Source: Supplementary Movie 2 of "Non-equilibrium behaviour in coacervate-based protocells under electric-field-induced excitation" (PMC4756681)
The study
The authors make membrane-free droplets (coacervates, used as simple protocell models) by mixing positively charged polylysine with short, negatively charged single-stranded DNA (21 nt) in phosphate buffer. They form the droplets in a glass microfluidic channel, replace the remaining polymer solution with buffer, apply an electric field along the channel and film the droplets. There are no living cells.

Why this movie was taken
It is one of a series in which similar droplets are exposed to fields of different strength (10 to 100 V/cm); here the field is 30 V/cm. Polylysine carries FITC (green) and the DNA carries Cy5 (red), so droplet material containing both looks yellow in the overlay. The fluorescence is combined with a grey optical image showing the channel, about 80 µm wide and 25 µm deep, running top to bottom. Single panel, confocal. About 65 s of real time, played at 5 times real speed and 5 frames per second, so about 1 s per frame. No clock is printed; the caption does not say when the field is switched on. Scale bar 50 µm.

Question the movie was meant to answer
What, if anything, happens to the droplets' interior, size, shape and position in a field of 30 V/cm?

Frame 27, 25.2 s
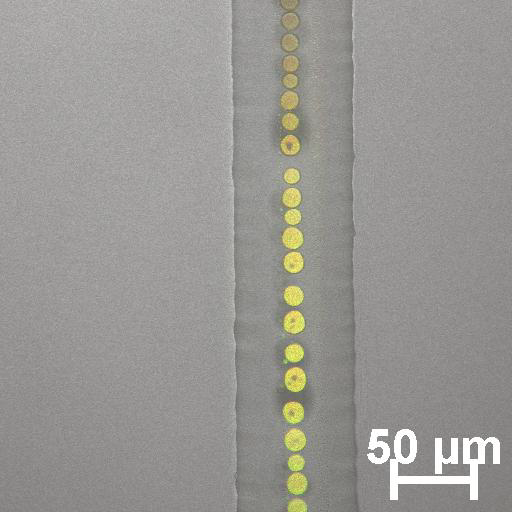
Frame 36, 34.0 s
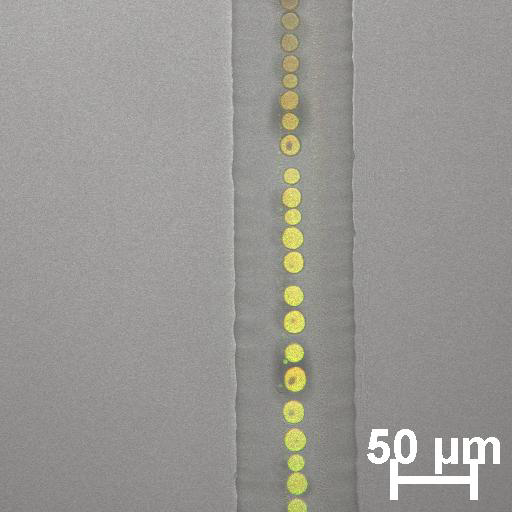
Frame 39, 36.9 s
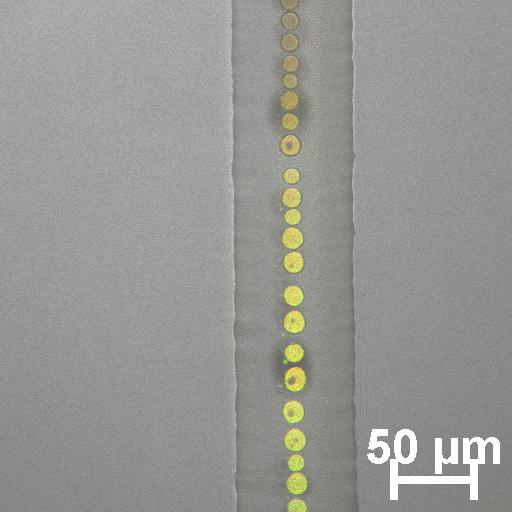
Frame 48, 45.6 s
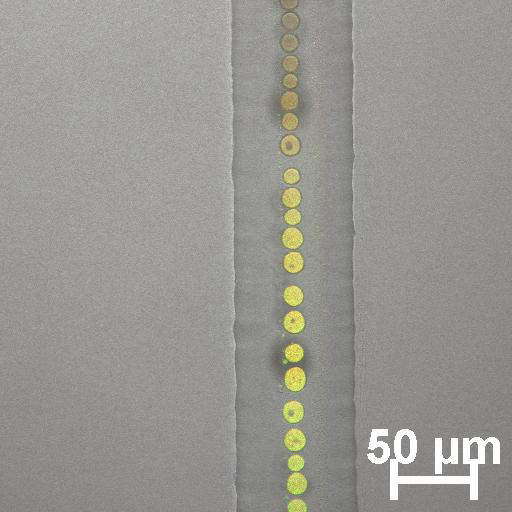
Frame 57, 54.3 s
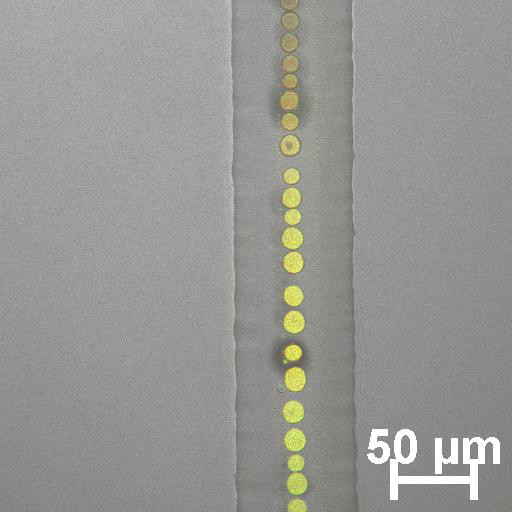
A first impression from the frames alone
A large off-centre vacuole vanishes within about one frame and the droplet is whole again, as if it had burst and resealed. Seen: the pocket is full-sized at 36.9 s and absent at 38.8 s (notes: gone one frame later), while neighbours keep or sharpen theirs. No lasting breach or size loss is visible. Inference: the vacuole reached the surface, released its contents and the liquid closed at once. Slow reabsorption should leave intermediate sizes, as seen in the gradual fading after about 51 s. If real, droplets can eject an aqueous compartment without breaking up.

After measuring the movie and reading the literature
Water pocket in a polymer droplet suddenly empties
In a field of 30 V/cm, a water-filled pocket inside one polymer-DNA droplet grew for several seconds and was gone about one second later with the droplet still whole, which fits the pocket release that the authors already describe.

The missing tests come first. Contact, breach and outflow in this droplet need a z-stack, faster frames or a dye in the pocket, and none can be run on this movie. The size test that could be run does not help: the outline step depends on threshold, and five clear losses at 40 V/cm show no consistent contraction.

The event itself is real. In one of 14 tracked droplets at 30 V/cm, a dark pocket grows to its largest area in frame 39 and is at noise level in frame 40, about one second later. Raw crops agree. Red and green fluorescence fill the spot while the optical channel hardly changes. Frame differences are even, the droplet does not jump, and the next droplet keeps its pocket for about ten more frames. A splice or focus jump is unlikely.

The first reader's explanation, that the vacuole empties through the surface and the droplet closes, remains the best at about 85%. Slow reabsorption should show shrinking stages, and two other droplets in this movie do fade over several frames. The main rival is movement out of the optical plane, about 12%. A rim of about 4 px still separates pocket from outline in frame 39, no plume is seen, and the pocket's earlier history is uneven, including a 4 px jump. Against it, the pocket was largest just before loss and none returned through frame 68.

The pattern repeats at 40 V/cm. A tracker flags 13 losses in 983 droplet-frames; 11 are clear by eye and two are not. Two pockets visibly drift to the rim before vanishing. Similar losses are visible at 50 V/cm, and none is flagged at 10 V/cm in 322 droplet-frames.

The finding is already in the source paper. The authors write that vacuoles disappear on contact with the droplet surface and release their contents without loss of droplet integrity. Figure 2b,c describes the cycle at 30 and 40 V/cm without significant change in size or shape. Figure 3b,c plots it at 80 V/cm, and Supplementary Figure 1 resolves the collapse to within about 0.1 s. Figure 4c,d shows at 30 V/cm that vacuoles contain outside water. A later study of enzyme-cut DNA droplets reports popping and resealing.

What is left unplotted is how release frequency depends on field: one flagged loss at 30 V/cm against 13 at 40 V/cm, from one movie each. That is too little to claim.

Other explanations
1) The vacuole moved out of the optical section (about 12%). For: single plane, in-plane rim of about 4 px before loss, no firm size loss or plume, and an uneven earlier history in the same droplet. Against: the pocket was largest and darkest just before loss, the droplet and its neighbours do not shift, and no pocket returns in frames 41-68. 2) Slow reabsorption (about 2%). Against: no intermediate size at 1 s sampling; by contrast the droplet at y 412 declines over frames 48-53 and the one at y 145 over about frames 58-65. Absorption in under 1 s is not excluded by the images alone. 3) Focus or stage jump, splice or display change (about 1%). Against: even frame differences, unchanged blue channel, pocket retained in the next droplet.

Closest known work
PMC4756681 (the source, opened): same experiment and same kind of event; the time-resolved release is plotted at 80 V/cm, not 30 V/cm. Nothing new in mechanism is left. PMC10275875 (opened as passages): DNA nanostar droplets cut by restriction enzymes; vacuoles grow, pop at the interface and the pore re-seals, as here; it differs in enzymatic drive, no field, and cycles of tens of minutes. PMC9372540 (search only, a check, not opened): coacervate droplets manipulated by an electric field.

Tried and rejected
First segmentation merged droplets; replaced by single-droplet boxes and tracking. The 6% area fall in a check is rejected because its threshold follows brightness. A check printed its step one frame late and is not used for area. The 2-4% contraction in my first version is withdrawn as support: threshold-dependent in the target and mixed in sign in the 40 V/cm comparison; higher thresholds in a check fail because pockets open the mask or droplets merge. The plume test found nothing and had no positive control. Two of 13 losses at 40 V/cm are unclear by eye, and several others are followed by new pockets within 3 frames, so passage through the plane is not excluded for each.

